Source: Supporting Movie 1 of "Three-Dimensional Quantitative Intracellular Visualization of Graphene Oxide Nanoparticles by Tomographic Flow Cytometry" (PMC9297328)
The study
The authors feed nanographene oxide (nGO), a material that absorbs visible light, to mouse embryonic fibroblasts (NIH-3T3), detach the cells with trypsin-EDTA after 24 or 48 h, inject them into a microfluidic channel and record them by label-free digital holography, to image nGO inside single cells in 3D.

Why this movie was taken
It shows the raw recording from which single cells are later cropped and processed. Left: a drawing of the off-axis holographic microscope (MP, microfluidic pump; MC, microfluidic channel; OB, object beam; MO, microscope objective; RB, reference beam; BE, beam expander; BC, beam combiner; PC, computer), with an inset labelled "Flowing and Rotating Cells". Right: the recorded grey-scale holograms. There is no dye; grey levels are light intensity, including interference fringes. The matching figure shows a cell after 24 h with nGO; that the movie is the same sample is likely but not stated. No clock or scale bar is visible in the supplied frames; frame interval not given.

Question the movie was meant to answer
How do suspended cells move and change orientation while they are in the field of view?

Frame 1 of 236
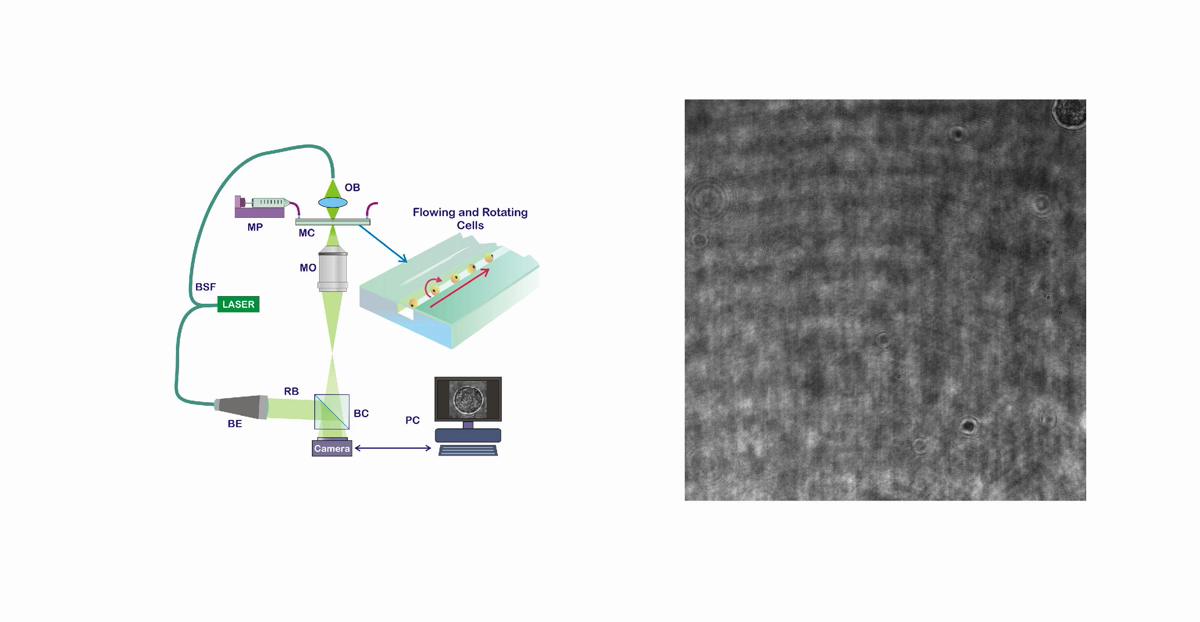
These NIH-3T3 fibroblasts normally live spread out, gripping the matrix through integrins tied to actin stress fibres. Trypsin cuts their surface adhesion proteins and EDTA removes the divalent cations that integrins and cadherins need, so the cells let go and cortical actomyosin tension rounds them up. Before that, they were probably given nGO, which cells of this kind generally take up by endocytosis and hold in vesicles. In the channel a suspended cell has nothing to crawl on, so the pumped fluid carries it. Flow is slower near the walls, and this shear across the cell should make it roll, presenting its nucleus, cytoplasm and any nGO from successive angles. The movie tests whether that happens.

At this moment the channel is nearly empty of cells: one rounded cell, cut off by a corner of the field, has a sharp curved outline and granular interior, consistent with detachment. Its contrast comes from refraction and absorption, so its granules cannot be called nGO. The much smaller ringed bodies are probably debris or particles at other depths; the compact dark one could be debris or an nGO clump. A single frame shows neither travel nor rotation, nor whether the cell is entering or leaving.

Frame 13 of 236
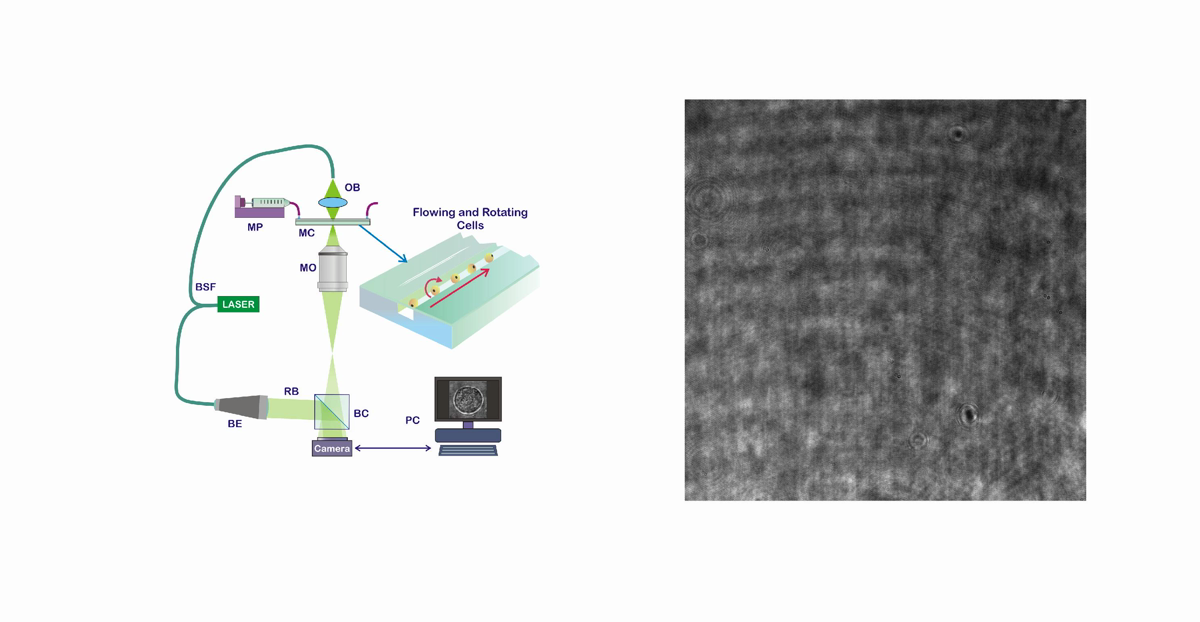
The pumped fluid carries the rounded fibroblast out of the imaged stretch of channel: its visible rim shrinks steadily at the corner until only a sliver is left, so it was leaving, not entering. It shifts by roughly two-thirds of a cell diameter at an even pace, as expected for passive transport of a cell with no substrate to pull on. Too little of it was in view to tell whether it rolled.

Smaller bodies reveal the flow around it. One ringed particle travels the same way about six times faster than the cell and leaves early, while the compact dark body creeps at roughly 40% of the cell's speed; others stay put, probably stuck to a wall or on the optics. Such a spread suggests particles at different distances from the walls, the shear that could turn a cell. The dark body goes from nearly round to elongated and tilted, consistent with slow tumbling near a wall, though defocus could contribute; its identity remains unknown.

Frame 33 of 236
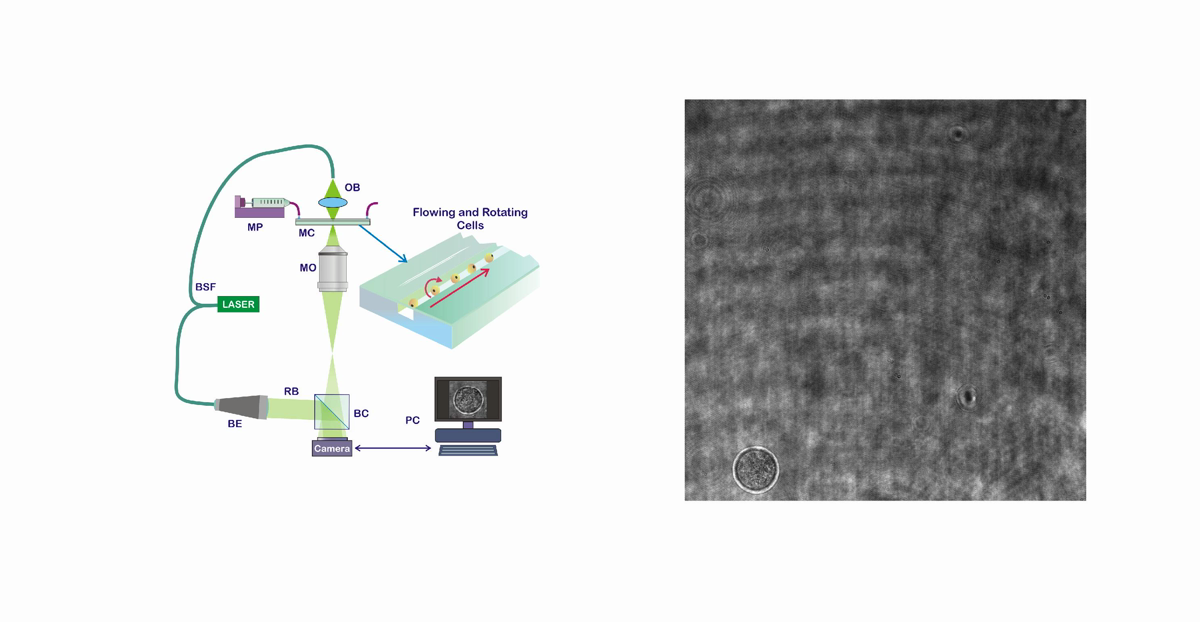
A second rounded fibroblast is carried into view from upstream, first as a rim at the field edge and then as a whole cell. It covers a little under one cell diameter in the ten or so frames after it appears, about half as fast again as the first cell, and keeps to a straight line with no sideways drift. That is what passive transport by flow predicts, and the difference in pace suggests that the two cells rode in different flow layers or met different flow. The dark body still creeps in the same direction, no faster than before and at about a quarter of the cell's speed, which favours different layers.

The whole outline is now visible: smooth, almost circular and free of blebs. The cell has probably been pulled round by its cortical actomyosin once its adhesions were cut, and this flow does not visibly deform it. Its bright rim comes from refraction, and its fine granularity probably mixes organelles with interference speckle, so neither nucleus nor nGO can be picked out. The granular pattern varies, but no feature can yet be followed across the cell, and a round outline would hide rolling, so rotation remains unproven.

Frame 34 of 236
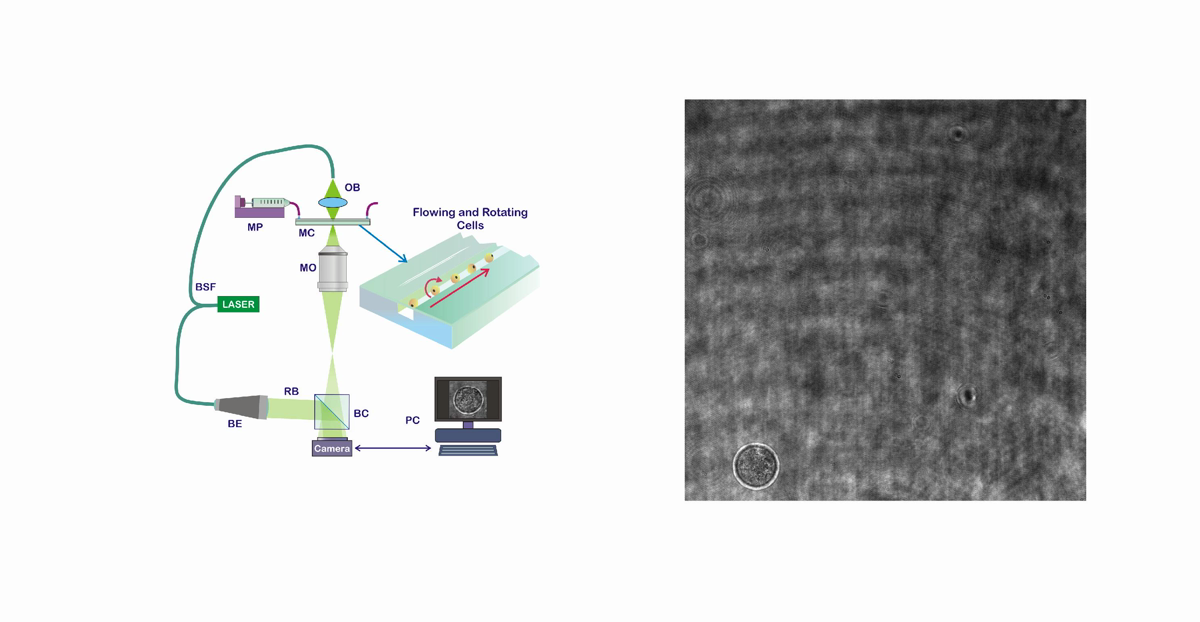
The flow carries the second fibroblast a little further downstream, by less than a tenth of its diameter over this single frame. The step is in the same direction as before and shows no visible sideways drift. The cell stays round and smooth-edged, with no bleb or protrusion, so its cortex is probably still holding the rounded shape against a weak fluid load.

The granular interior looks slightly different, but the change is no larger than speckle could produce as the cell crosses the fixed interference pattern. One step is also too short to show rolling: a cell turned by shear would rotate only slightly while moving this far, so the interval neither supports nor weakens rotation. The dark body advances even less than the cell and keeps its tilt, consistent with its slower flow layer. A faint ringed body also shows up in mid-channel, possibly a fast particle at another depth, but one frame cannot establish its path.

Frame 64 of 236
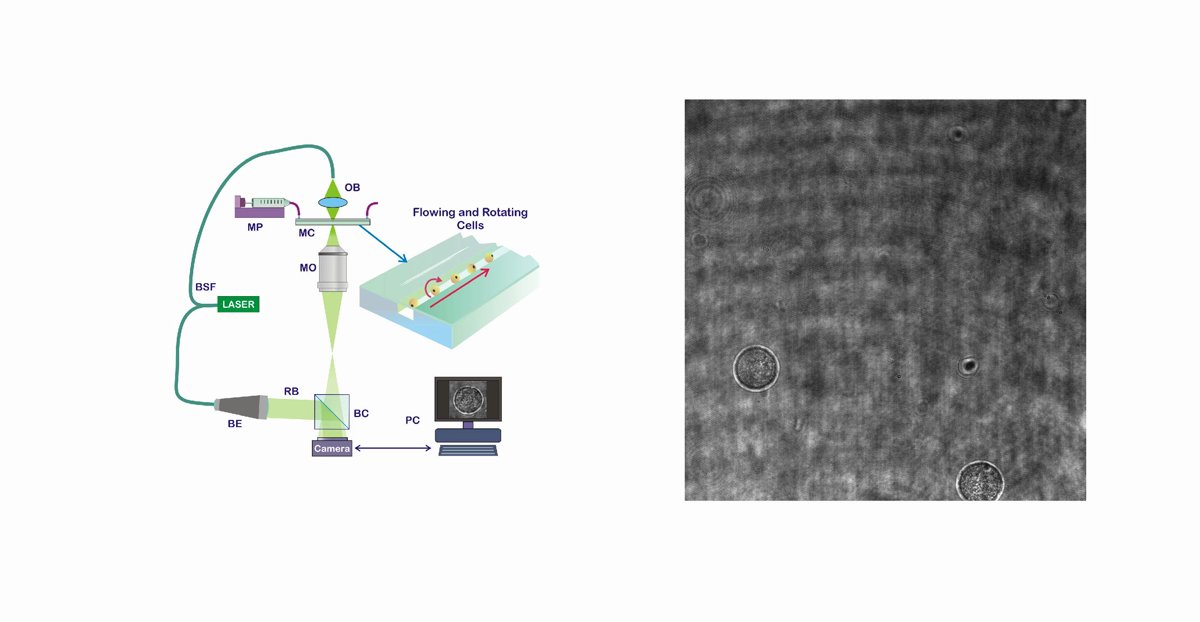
The flow keeps carrying the second fibroblast along a straight line, a little over two cell diameters, but the cell slows by about a quarter toward the end while the dark body hardly changes pace. It has perhaps settled into slower fluid nearer the floor. A third rounded cell enters from upstream on a different lane and roughly matches the second cell's pace, so both probably ride at a similar height. Both stay smooth and round, with no blebs or protrusions.

The second cell now shows signs of rolling. A dark patch inside it drifts from its front half to its rear margin within about 20 frames, falling behind the cell at about a third of the cell's speed. A fixed fringe would fall back at the cell's full speed, so the patch belongs to the cell and probably lies on its wall-facing side. That path is roughly a quarter turn. Fine grain also changes, but fringes contribute to that.

The dark body creeps at about a third of the cell's speed and goes from elongated to nearly round, then elongated again with a different tilt, as in tumbling. The faint mid-channel body appears to move slower than the cell, so my "fast particle" suggestion was probably wrong.

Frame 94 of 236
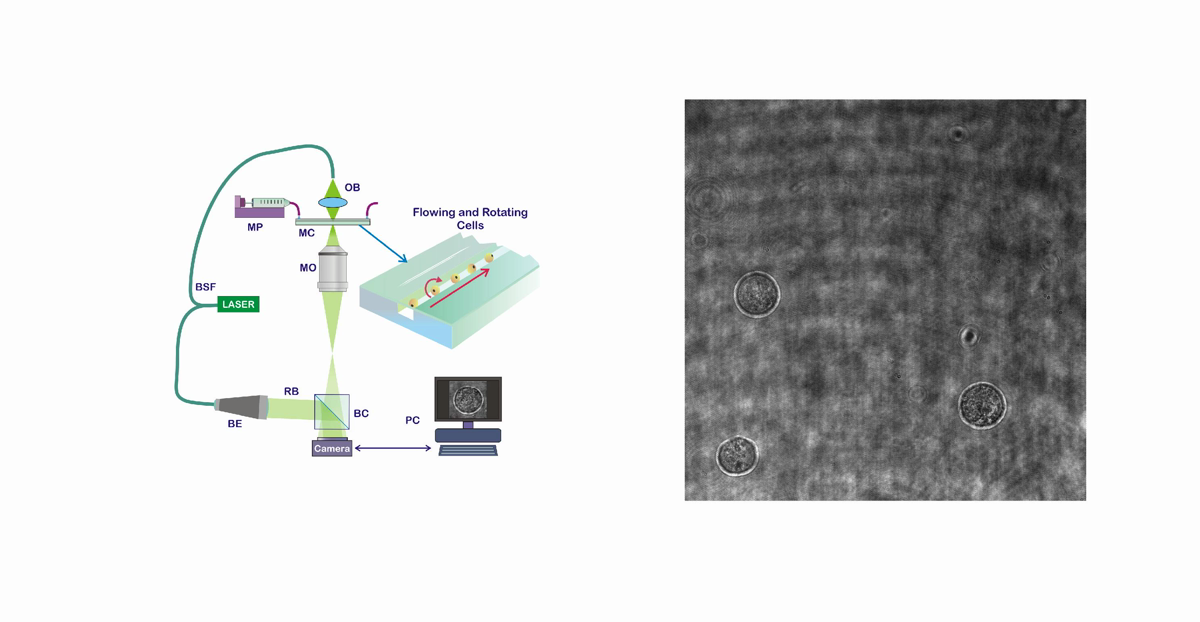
The flow now carries a fourth rounded fibroblast in from upstream, behind the second cell and in nearly the same lane, while the second and third each advance about 1.7 cell diameters at an even pace. The fourth is slightly smaller, perhaps earlier in its cell cycle, yet no slower. All keep straight paths without blebs; the fourth's outline is slightly angular, unlike the smoother second. Nothing suggests active movement or renewed adhesion.

A small elongated body overtakes the second cell at about three times its speed, while the dark body creeps at about 40% and the faint mid-channel body at about 20%. This strengthens the case that the cells travel in slower flow near a wall, where shear should roll them. The dark body again changes tilt, as if tumbling.

The second cell supports rolling more firmly: a dark patch, possibly the one last seen at its rear margin, moves forward to the middle of the cell, gaining on the cell that carries it. No fixed fringe could do that, because fringes only fall behind. The patch is now probably on the side facing mid-channel. Dark patches in the fourth cell also start to creep forward from its rear.

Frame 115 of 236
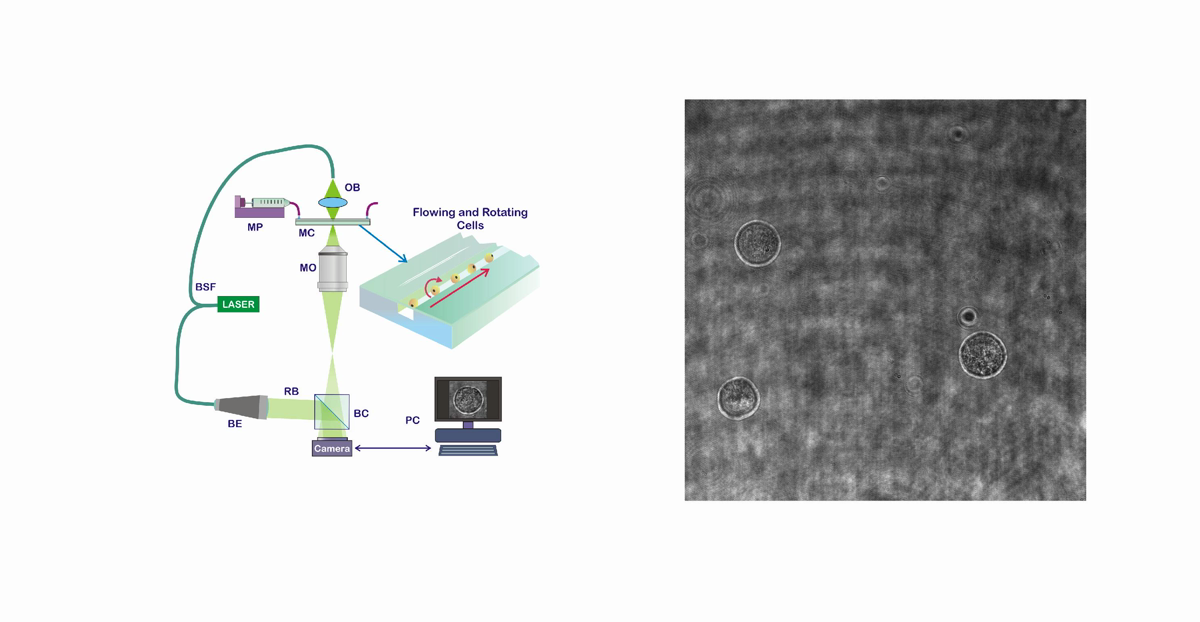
The flow carries all three fibroblasts further along straight lanes: the second and third each advance about 1.1 diameters, while the smaller fourth covers about 15% more distance. A smaller cell resting on the floor should sit in slower fluid, so the fourth probably rides slightly higher; the cells need not share one height, as I had suggested for the second and third. None blebs, spreads or stalls, so there is no sign of re-adhesion.

The third cell closes on the creeping dark body, which keeps about 40% of its speed and again looks rounder, continuing the apparent tumbling.

The fourth cell visibly rolls. Its large dark patch moves steadily forward from near the rear margin to just past the middle, while an angular corner of its outline passes its leading edge. A patch that outruns its own cell cannot be a fixed fringe, so the side facing the camera's view here is turning downstream, as shear near a wall would turn it. The patch could be nGO, a vesicle or part of the nucleus; darkness in a raw hologram cannot separate these.

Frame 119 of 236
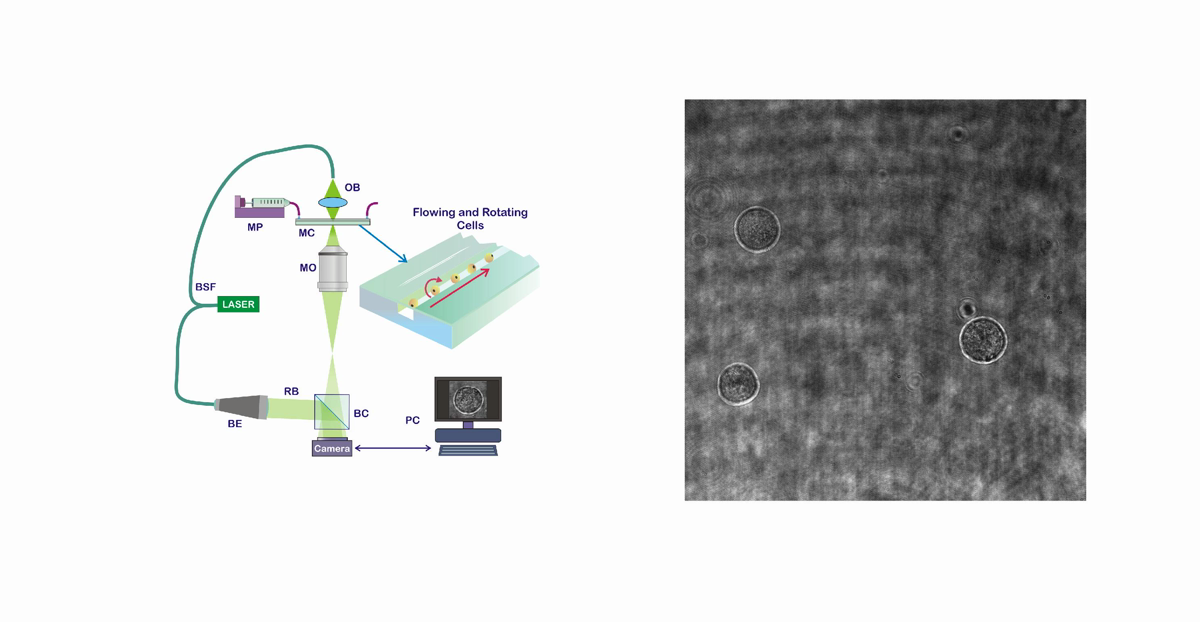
The flow brings the third fibroblast up against the slow dark body, so that their rims almost touch in projection. The cell covers about 0.3 of its diameter, the body about half that distance. The cell keeps its pace, straight lane and round outline, with no dent or bleb. The body turns from nearly round to elongated and tilted, and may edge slightly aside. Continued tumbling explains the tilt, but fluid displaced by the approaching cell could also be turning and nudging it. Contact is not shown, because the two may lie at different heights.

The second and fourth cells advance by a similar distance, so the fourth's slightly faster pace is not evident over this short interval.

The fourth cell keeps rolling. Its dark patch edges a little further into the leading half, a small step that continues its forward path and fits a turn of about 15°, less than half the 35–40° that rolling without slip would give. Its bright patch also shrinks, though fringes could contribute to that.

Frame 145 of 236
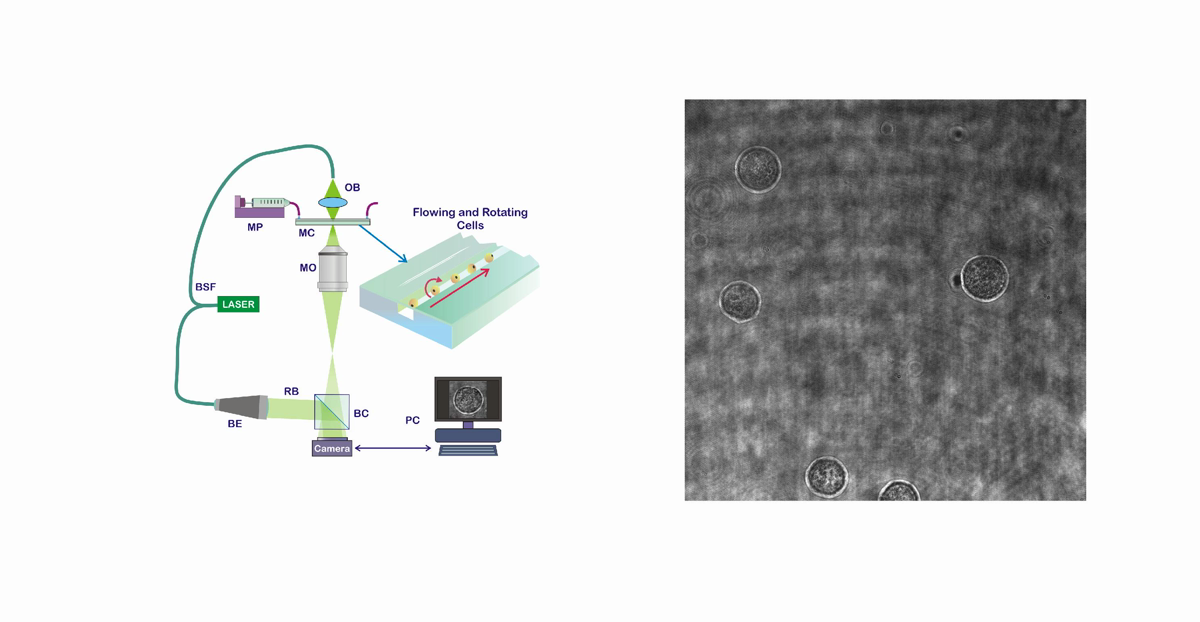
The slow dark body gives way as the flow carries the third fibroblast past it: it slides aside along a curve matching the cell's margin and ends level with the cell's flank, covering half the cell's forward distance. The cell keeps its lane and round outline. Deflection without overlap suggests they lie at similar heights and interact, through displaced fluid or light contact, so independent tumbling no longer explains all the body's motion. Whether it sticks to the cell is not yet clear.

The second and third cells each advance about 1.3 diameters, but the smaller fourth covers roughly 40% more distance and gains on the second. Its faster pace, lost over the last short interval, is now clear, supporting a position in faster fluid. Two more rounded cells enter from upstream.

The fourth cell completes about half a turn since frame 96. Its dark patch runs forward to the leading margin and fades there, and the angular corner of its outline, last at the leading edge, now lies at the rear. It has travelled nearly four diameters meanwhile, so it turns at a little under half the rate of rolling without slip: it is carried near the wall and turned by shear rather than gripping the surface.

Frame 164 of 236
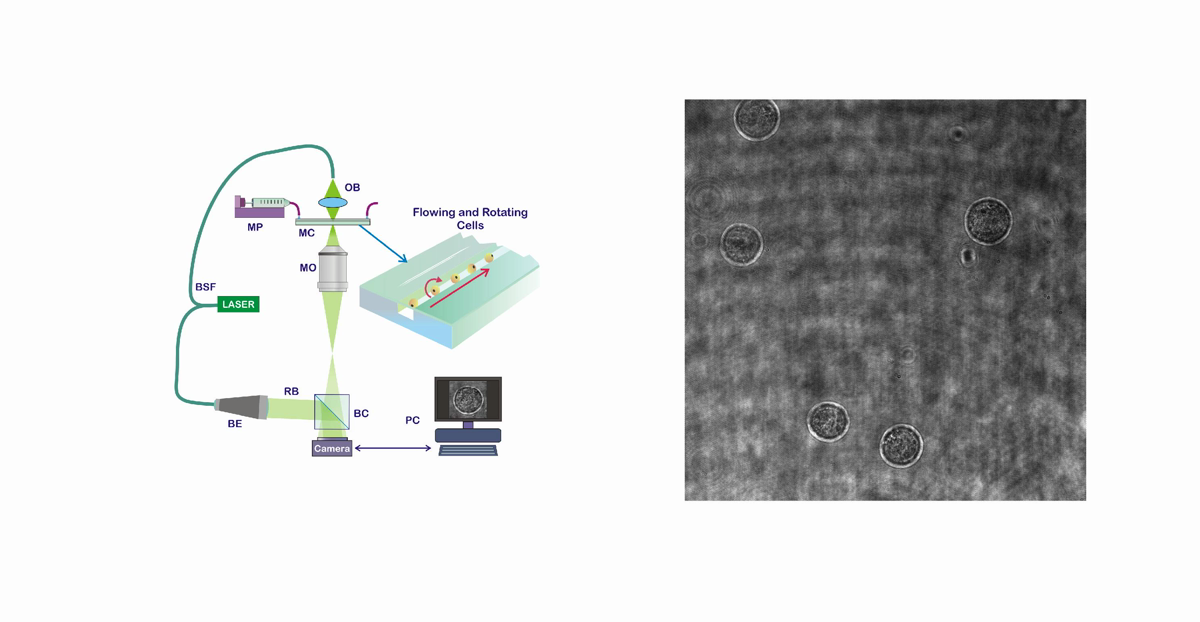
The slow dark body lets the third fibroblast go: it swings from the cell's flank around to its rear margin, then a clear gap opens as the cell travels on. It is therefore not firmly stuck to the cell membrane. The body covers just under half the cell's distance and edges back behind the cell, much as fluid closing in behind a slowly moving sphere would carry it. Very weak or brief contact cannot be excluded, and its changing shape still fits tumbling.

The second cell is starting to leave downstream, while the fifth and sixth, both now whole, look rounded and bleb-free. All are carried along nearly straight lanes at similar speeds. The fourth gains only about 10% on the second and matches the third, so my case for its riding in distinctly faster fluid is weaker.

The second cell completes a full turn: its interior again matches the pattern it carried about 118 frames and 6.9 diameters earlier, so it turns about 50° per diameter, under half of rolling without slip. Meanwhile dark patches in the fourth and fifth cells drift rearward far more slowly than fixed fringes would, as the wall-facing side of a rolling cell should.

